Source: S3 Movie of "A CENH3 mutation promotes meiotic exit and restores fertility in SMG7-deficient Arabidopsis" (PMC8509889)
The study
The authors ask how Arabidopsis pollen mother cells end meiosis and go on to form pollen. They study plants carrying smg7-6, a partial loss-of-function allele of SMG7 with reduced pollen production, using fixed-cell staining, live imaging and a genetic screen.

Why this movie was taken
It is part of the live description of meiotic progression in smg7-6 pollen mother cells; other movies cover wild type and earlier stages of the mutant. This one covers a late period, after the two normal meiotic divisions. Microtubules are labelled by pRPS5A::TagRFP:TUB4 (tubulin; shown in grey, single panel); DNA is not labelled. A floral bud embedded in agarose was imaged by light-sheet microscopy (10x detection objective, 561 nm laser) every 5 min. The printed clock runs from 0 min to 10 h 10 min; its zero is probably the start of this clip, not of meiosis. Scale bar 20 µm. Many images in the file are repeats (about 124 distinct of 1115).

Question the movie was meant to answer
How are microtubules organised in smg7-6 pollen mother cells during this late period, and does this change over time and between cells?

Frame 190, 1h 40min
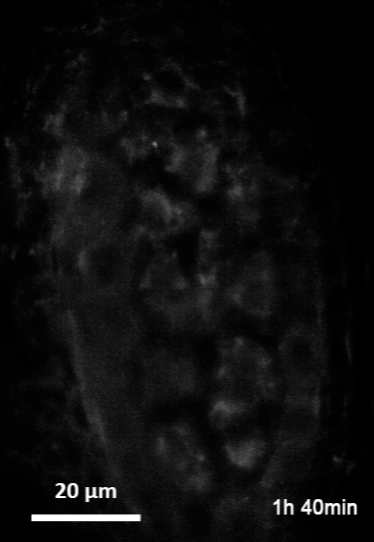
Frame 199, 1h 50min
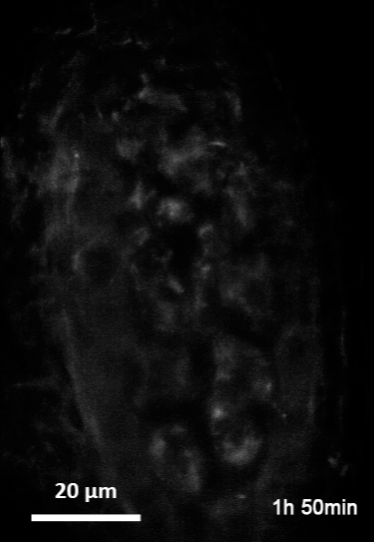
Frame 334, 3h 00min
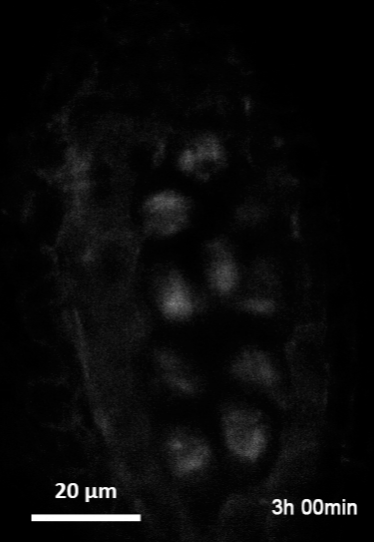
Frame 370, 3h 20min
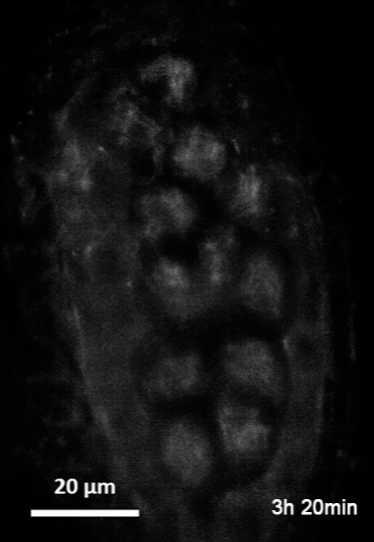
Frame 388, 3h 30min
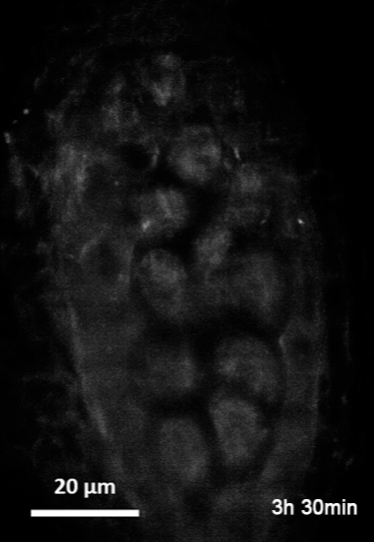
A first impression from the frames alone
Continuous tubulin rims seem to straighten into polygons of pole-sharing rods. Seen: at 1h 50min to 2h the right basal PMC has a curved band around most of a dark interior. By 2h 20min to 2h 30min this has become straight rods joined at angles, like three sides of a rectangle. The mid-left PMC goes from a ring at 2h to a thin diamond-like outline at 2h 20min to 2h 30min. Inference: in round two, several spindles may form by straightening a shared rim, so that neighbours share poles. This differs from the round-three route in the notes, where separate shells each collapse into one rod. The rim might enclose one large irregular nucleus, or line a central organelle-rich zone with nuclei around it. The choice of route could affect how chromosomes are later sorted into compartments.

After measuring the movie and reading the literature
Microtubule loops break into joined spindle-like rods
In a mutant whose pollen mother cells keep rebuilding spindles, two of four closely followed cells showed a loop of microtubules that became angular and broke into straight rods touching at their ends; the paper's images already show similar polygons, and whether the rods truly share poles is untested.

What the movie cannot test comes first. It has no DNA, nuclear-envelope or pole label and no depth information, so shared poles and a shared-rim mechanism remain untested. Two tests that could be run, side curvature and loop size, were inconclusive.

Pollen mother cells of smg7-6 rebuild spindles repeatedly in one undivided cytoplasm. In the 2 h round I followed four cells closely. Two made a closed or nearly closed loop before rods, one an open C that became a V, and one separate patches that became separate rods. The loop cells were chosen by the first reader, so this is not a frequency.

The right basal loop is four-sided from about 1h55 to 2h10. Its bottom side then fades from 40 to 5-8 grey levels, its top to about half, and two 7 micron rods remain. The mid-left cell goes from ring to thin diamond to detached sides. At 1h40-1h50, however, the right basal cell has an upper patch and a lower crescent with a gap of 105-130 degrees, not a rim. It is already angular when it closes. Angular coverage does not separate loop from later rods well, and also scores high in the control cell once and in diffuse arrays.

Elsewhere, one S2 cell in meiosis III goes from curved loop to zigzag. The matching meiosis IV round in S2 gives only an equivocal oval, and the 5 h round here shows no clear closed loop in its lower cells. Wild type shows none in an overview.

The paper already pictures such shapes. One smg7-6 late anaphase III cell is a nearly closed polygon of rods carrying chromosomes around a field of small DAPI dots, one EMS30 cell is similar, and the live meiosis IV panel shows joined rods. The text says four separate spindles. I therefore favour peripheral spindles meeting end to end around a central zone, at about 0.5. A single-nucleus shell and plain overlap in projection remain open: randomly placed rods give two or more coincident corners in 0.7-34% of simulated cells, depending on assumed section and tolerance. Maize provides the nearest mechanism, a perinuclear ring turning into a spindle.

Verdict: a genuine shape, already in the source figures. Only the live order of patches, loop and rods, in two followed cells, is additional.

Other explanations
(1) One perinuclear shell around a single large or restitution nucleus (~0.2). For: fitted ring diameter at f213 is 5.9 um, inside the range of wild-type tetrad-stage shells (4.1-5.8) to prophase I shells (5.9-8.0) (some fits visibly misplaced); perinuclear rings precede plant spindles. Against: patches come first; fixed cells have chromosomes on the sides. Not excluded.
(2) Separate spindles overlapping in projection with no link (~0.25). For: 10x low-NA detection and section/projection not stated in the Methods passage. Monte Carlo of four tangential 7 um rods: >=2 coincident corners 0.7-12% (4-6 um section), 4-34% (full depth); >=3 corners 0.1-2.4%, 0.5-10%. The model's radius, spacing and tolerance were assumed, and with selected cells these rates do not rule chance out. Against: the top link of the right basal cell stays above interior in all 12 images f213-313, and the loop precedes the rods.
(3) First reader's version: a continuous shared rim straightens, specific to round two (~0.05). Against: discontinuous patches first in the right basal cell; already angular when it closes; one side fades; 2 of 4 followed cells do not form a closed loop; a loop-like cell also occurs in S2 meiosis III. The mid-left ring-to-diamond is the one case in its favour.
(4) Drift, repeated-frame or display artefact (<0.02): shapes persist across registered distinct images.

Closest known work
Nearest: PMC8509889 (opened), same mutant and movie; its figures show the polygon. Left as new: only the live order patches, loop, rods, in 2 of 4 followed cells. PMC9031645 (opened): live maize meiosis, perinuclear ring becomes a spindle of about ring diameter, 45% tripolar, one fusion of two spindles; differs in being one nucleus to one spindle. PMC3406007 (opened, passages): four spindles in meiosis III of tdm and TAM-delta-D; no live sequence in passages read. PMC12589714 (opened, passages): organelle band and actin separate meiosis II spindles; fused spindles in jas. PMC7012603 (opened, passages): smg7-1 live chromatin only. PMC13284301 (opened, passages): smg7-6 extra divisions; no spindle geometry in passages read. PMC6559805: abstract only.

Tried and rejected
Continuous rim at 1h50 in the right basal cell: rejected. Straightening from side bow: inconclusive, noise as large as effect. Loop size to tell one nucleus from a central zone: inconclusive; the first automatic search picked gaps between cells and had a wrong S2 scale. Angular coverage as a discriminator: poor. First crop labelled right basal was the mid-right cell, corrected in a check. Route specific to one round: not supported. A cell-by-cell frequency across all cells and rounds was not made.

